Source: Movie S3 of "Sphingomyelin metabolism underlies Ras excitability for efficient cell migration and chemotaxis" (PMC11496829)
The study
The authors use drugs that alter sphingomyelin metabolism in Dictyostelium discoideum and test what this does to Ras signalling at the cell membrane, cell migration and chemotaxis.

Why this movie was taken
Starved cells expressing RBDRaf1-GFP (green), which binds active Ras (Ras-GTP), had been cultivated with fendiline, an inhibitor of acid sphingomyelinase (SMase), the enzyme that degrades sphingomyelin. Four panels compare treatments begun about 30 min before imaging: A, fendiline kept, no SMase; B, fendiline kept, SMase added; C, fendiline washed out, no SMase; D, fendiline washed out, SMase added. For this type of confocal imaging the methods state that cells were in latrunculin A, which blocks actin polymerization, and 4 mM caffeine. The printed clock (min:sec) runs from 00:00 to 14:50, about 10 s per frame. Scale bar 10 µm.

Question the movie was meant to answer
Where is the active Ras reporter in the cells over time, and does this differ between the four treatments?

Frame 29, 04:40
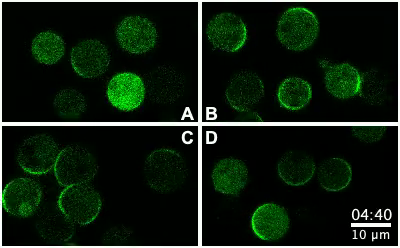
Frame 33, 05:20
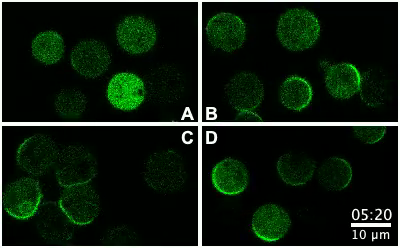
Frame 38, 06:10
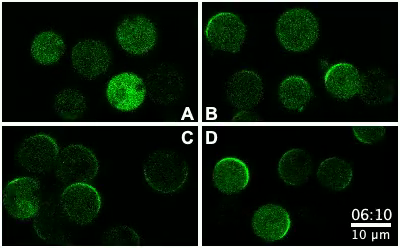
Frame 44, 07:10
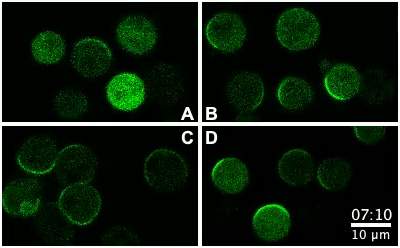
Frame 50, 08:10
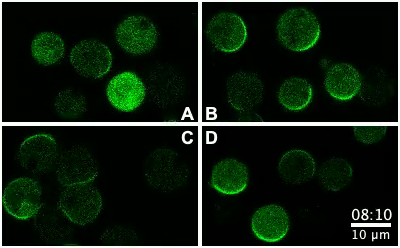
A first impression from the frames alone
A Ras domain completes about one full turn, goes silent, then restarts on the opposite flank and runs the other way. Seen: the crescent moves counterclockwise from the right side (about 04:40–05:20) over the top (05:50), down the left (06:40–07:10), underneath (08:00) and back to the right side (08:50–09:50). It fades, and the rim is quiet at 10:30–11:00. Activity returns on the left by 11:20 and then runs clockwise over the top (12:40–13:00) to the right (13:30) and underside (14:20). An earlier clockwise run ended underneath at 03:10–03:20 and was followed by firing at the upper left at 04:10, again far from where it died. Inference: inhibition left by the wave may persist longest where it ended, so the opposite membrane recovers first, and a new ignition can choose its direction afresh. Excitable Ras waves are established; a rule linking extinction site, restart site and handedness would be less expected.

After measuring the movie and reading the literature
Ras patch circles, vanishes, restarts elsewhere, reverses
In one drug-treated amoeba a patch of active Ras circled the membrane once, disappeared from the imaged plane for about 50 seconds, and reappeared on the far side running the other way; across other cells new patches only modestly avoid the last site, and reversal is no more common than keeping direction.

The event is real in the imaged plane. An active-Ras crescent slides clockwise to the underside and vanishes at frame 21. A second one, clear from frame 27, circles counterclockwise for about one turn (+362 to +380° by two measures), slows, fades over frames 60-63 and leaves the rim flat for about 50 s. At frame 68 activity returns at the lower left, about 143° from where it ended, and runs clockwise for 316°. Stable radius and even frame differences exclude focus loss and splicing.

Whether the domain truly dies is untested. A single plane cannot see the poles; the silent time roughly suits a pole crossing, the azimuth stalls beforehand, and the interior brightening is strongest at the centre, as polar haze would be. The brightening also fits probe release to the cytosol, but that relation is inconsistent over cells.

The first gap is different. Two ignitions compete: the upper-left one is gone within a frame of the one at the neighbour contact taking hold, and the winner lies about 90° from the old site. So only one of this cell's two gaps is a plain far-side restart with reversal.

Does a rule hold? In 40 bounded gaps from 14 cells, 29 restarts lie over 90° away and 19 over 120° (20 and 13.3 expected); 13 of 14 cells lean away, and the score is 0.34 with bootstrap interval 0.21-0.49. Against this, within-cell shuffles are borderline (0.001-0.056), longer gaps alone give 0.028-0.18, and outside the main movie only 4 of 11 exceed 120°. Fixed hot spots remain possible. In 9 of 19 far gaps a pole crossing looks too slow, in 7 of 19 it does not. Direction is kept as often as or more often than reversed at every setting, 10:10 to 22:12, and among far restarts 6:5 to 12:7: no handedness rule.

The source paper shows this field in Fig 5E and plots broken and reversing tracks in Figs 5F and 6B, but scores only wave, transient or none. Rotation reversal around a pinned point is published for PIP3 in 3D; refractoriness is standard; local inhibition is in pseudopod models. What is left as new is a modest bias in restart position, where a review says random. I judge the event ordinary excitable-wave behaviour; cause and 3D path are inferred.

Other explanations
1. Domain crosses a pole out of plane and re-enters on the far side: about 25% for the target's second gap. For: at 13-16°/frame, 5 silent frames is 65-80° of travel, roughly enough for a domain about 100-130° wide (inference); azimuth nearly stalls before the gap, as it would if the domain turned poleward; interior rise in gap 2 is greatest at the centre (1.30, 1.23, 1.20, 1.00 outward), as polar haze would be. Against: target interior rises 1.13x and 1.20x in the gaps, neighbours average about 0.93 and 1.04, fitting release to cytosol; but one neighbour also rises to 1.17 in gap 2, and rim-interior correlation runs from -0.75 to +0.26 over cells, so the test is not decisive. Population: in 9 of 19 far gaps the estimated silent travel is under 40° and in 7 of 19 it is at least 60°, so pole passage is hard for about half and open for the rest.

2. Fixed hot spots or neighbour contact choose the site: about 13%. For: the f26-28 ignition sits on the contact protrusion; borderline within-cell shuffles. Against: the f68 restart is on free membrane.

3. Focus, bleaching, splicing or display artefact: under 2%. Against: stable radius, even frame differences, neighbours still showing domains.

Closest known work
Nearest: PMC8479871 (opened by passages): 3D PIP3 waves in actin-inhibited Dictyostelium; in a nearly spherical cell rotation sense switches by turning around a singularity pinned at the contact perimeter. Same: reversal of rotation, refractory wave behaviour. Differs: PIP3, continuous in 3D, no restart-offset statistics. It also shows how a reversal can happen without extinction.

Others:
- PMC10933043 (opened by passages): review; transient domains at random locations, refractory period, caffeine gives waves. Differs: no offset measured.
- PMC6432713 (opened by passages): Ras-GTP waves under latrunculin and caffeine; no restart rule in passages read.
- PMC11079865 (opened by passages): simulated PIP3 waves; secondary waves in large cells.
- PMC3310873 (opened by passages): pseudopod model with local inhibitor and memory; different readout.
- PMC7877599 (abstract only): short-term local memory of last pseudopod.
- PMC3944603, PMC2901443 (tried, not available).

Left as new: only a modest measured bias of restart position away from the last site.

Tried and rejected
- Reversal rule: rejected. Same:reversed 10:10 to 22:12 in bounded gaps; the earlier count 21:9 depends on setting.
- Offset growing or shrinking with gap length: no consistent trend.
- Interior brightness as proof of extinction: suggestive in the target, inconsistent over cells, centre-weighted in gap 2.
- Interior dipole as tracker of a polar domain: at noise level, confused by dark organelles.
- First pooling included gaps touching the movie start; removed in checks.
- Not pooled: C_L, C_ctr, A_L, A_LL (static or contact signal), D_mid (always on), A_UR, A_bri, M1 fendiline cell, all S2 cells.

